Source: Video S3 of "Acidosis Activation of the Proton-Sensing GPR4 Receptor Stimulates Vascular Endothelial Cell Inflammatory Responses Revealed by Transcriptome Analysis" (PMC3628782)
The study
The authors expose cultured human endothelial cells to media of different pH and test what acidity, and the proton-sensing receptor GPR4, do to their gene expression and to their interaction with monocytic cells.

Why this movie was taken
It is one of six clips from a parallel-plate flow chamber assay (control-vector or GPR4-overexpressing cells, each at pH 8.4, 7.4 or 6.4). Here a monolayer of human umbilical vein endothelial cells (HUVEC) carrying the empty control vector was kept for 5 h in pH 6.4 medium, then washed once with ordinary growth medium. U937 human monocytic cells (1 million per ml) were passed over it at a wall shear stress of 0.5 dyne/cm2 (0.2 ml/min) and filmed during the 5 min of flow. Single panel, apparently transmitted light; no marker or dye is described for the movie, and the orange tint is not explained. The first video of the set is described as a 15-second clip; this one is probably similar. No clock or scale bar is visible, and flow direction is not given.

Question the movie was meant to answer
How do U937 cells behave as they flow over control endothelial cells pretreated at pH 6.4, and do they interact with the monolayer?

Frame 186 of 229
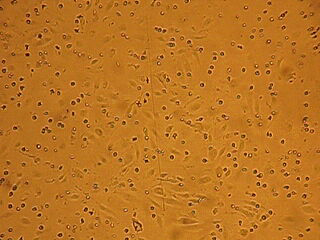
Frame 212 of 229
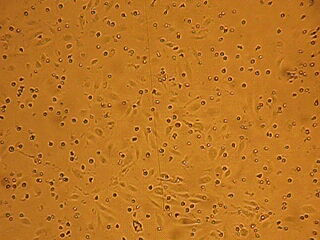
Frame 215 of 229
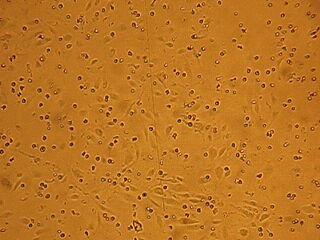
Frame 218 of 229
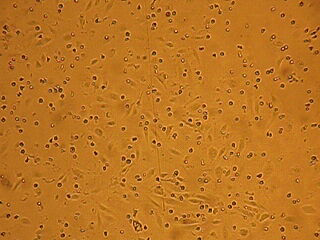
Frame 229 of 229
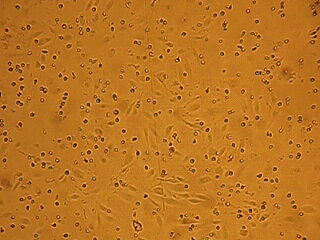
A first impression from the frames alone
Released cells regain speed gradually, over several frames, instead of at once. Seen: the cell between the HUVECs nearly stops around frames 212-215, then moves about half a diameter per frame by 218 and, by rough reading of the sheets, only about two thirds of a diameter per frame between 222 and 229, still below the usual near-wall pace. The notes describe the same multi-frame acceleration for the upstream-edge cell (about five frames) and the side-margin cell. Established: a cell this size in medium has negligible inertia, so clean failure of its last bond should restore free speed within far less than one frame. Inference: the hold is lost in steps. Candidates are membrane tethers being pulled out, several weak bonds failing in turn, or the cell slowly lifting out of close contact. The notes report the acceleration but do not draw this conclusion.

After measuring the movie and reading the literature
Released monocytes regain speed over several video frames
In 17 of 20 tracked cases, a monocyte-like cell leaving a brief stop on an endothelial layer took several video frames (typically about five, roughly a third of a second) to get back to its drifting speed instead of one; why is untested.

The cause cannot be tested here: there is no high-speed footage, membrane dye, blocking antibody or inert bump. What can be tested is whether recovery of speed really takes several frames. It does, in 17 of 20 releases from six movies, and in 6 of 6 in this one.

Flow runs left to right at about 5 px/frame and is steady. The cell between two spread HUVECs nearly stops, rises to 3 px/frame in about three frames, then creeps to about 4. The upstream-edge and side-margin cells behave alike.

My first tracker could not follow an abrupt release and would have produced this result by selection. The rebuilt one returns inserted one-frame releases as one-frame jumps, 23 of 24. In real releases, speed in moving frames 2-3 was below 0.8 of its later value in 17 of 20, against 4.4% of 2,803 free-drift segments; 80% was first reached after a median of five frames. Three releases recovered almost at once, in S2, S5 and S6. Gradual releases occur in every movie, so they are not tied to acid or GPR4.

A cell has negligible inertia, so something still slows it. Local flow is a weak candidate: most cells in the same lanes passed with little slowing, though a few slow ones dipped near the sites. Membrane tethers throughout the recovery fit poorly: with neutrophil values even 1 px/frame needs far more than the available drag, and the slower recoveries outrun reported 2-30 um tethers. This rests on an inferred scale, and softer tethers have been assumed for monocytic cells. More likely the cell goes on rolling or brushing over the surface, residual bonds and close-contact drag fading together. One pair of cells stopping at one site with similar speeds afterwards agrees. Against a purely bond-based story, stopping is often gradual too, and paired stops and releases do not differ (p=0.31).

So the observation stands, "not a single clean break" is reasonable, but "in steps" is not shown and the tether candidate is weakened. The source paper's flow-assay passages and Fig 7 give adhesion counts only. Serial bond rupture with forward jumps is already described. What is left is a measured recovery time course for U937 on HUVEC at low stress: a modest new case of a known kind.

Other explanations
1. Near-wall hydrodynamics alone (the gap widens and drag falls): about 22%. For: standard sphere theory (recalled) gives a slow log rise that fits 0.6 to 1.0. Against: lower values in frames 2-3 would need nanometre gaps, implausible for a microvillous cell (inference). Untested: cell height.
2. Slow local flow or terrain at the site: about 8%. Against: most cells in the same lanes (within 4 px) passed with little slowing, at about 4-9 px/frame. For: a few slow passers did dip. At (138,157) one went 6.1 to 3.1 and stayed near 3.5; at (169,79) one went 4.9 to 3.7; near (225,170) one went 5.4 to 4.0 just downstream. Passers may ride higher.
3. Membrane tethers drawn out through the whole recovery: about 7%. For: known in rolling leukocytes and modelled for monocytes. Against: with neutrophil values, 1 px/frame (60 um/s) needs about 700 pN against about 80 pN of drag (inference from the assumed scale). Recovery also covers roughly 80-120 um in the slower cases, against 2-30 um tethers. The THP-1 model uses softer tethers (25 pN, 1 pN s/um) and 150 pN drag, so this is weakened, not excluded.
4. Tracking, compression or pump artefact: about 3% (controls).

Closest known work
Nearest: PMC4928115 (opened passages). Neutrophils rolling on P-selectin: breaking one tether gives an immediate microjump (1.7 times the next displacement); several breaking within about 0.5 s give a very large jump. Same: the hold is shared by serial load-bearing attachments. Differs: jumps rather than smooth recovery to free drift, other cell and substrate, 20-fold higher stress.
PMC3654224 (opened passages): review; rolling is jerky because each bond rupture gives a discrete forward displacement. The general idea of stepwise loss is thus already in print.
PMC3656870 (opened passages): monocytic THP-1 AFM plus a model in which speed in flow depends on tether number. No measured release trajectories in those passages.
PMC8230032 (opened passages): tether mechanics review; supplies the force-speed relation.
PMC4474963 (opened, my search words found nothing): neutrophil tethering simulation.
Left as new: the measured time course of speed recovery for U937 cells leaving HUVEC at low stress. Searches of titles and abstracts did not show one; full texts and closed papers were not covered.

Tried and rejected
The first tracker was dropped: its gate lost 24 of 24 inserted abrupt stops and releases, which would have manufactured the finding. An independent search for vacated positions returned 24 hits, many of them swaps or passing cells; among eight checked in strips, S4 (142,53) and (101,162) looked like passing cells over static features, while S4 (187,84), S5 (234,79) and S6 (45,225) were real gradual releases. It did not give an independent count. Main (37,36) at frame 185 was rejected because the held cell is still there until about 222, and (58,5) because a dark cell remains at the site. I had earlier counted two near-immediate recoveries; the last check gives three, one of them in S6. A pH or GPR4 difference in recovery time was not pursued: 1-6 events per movie.

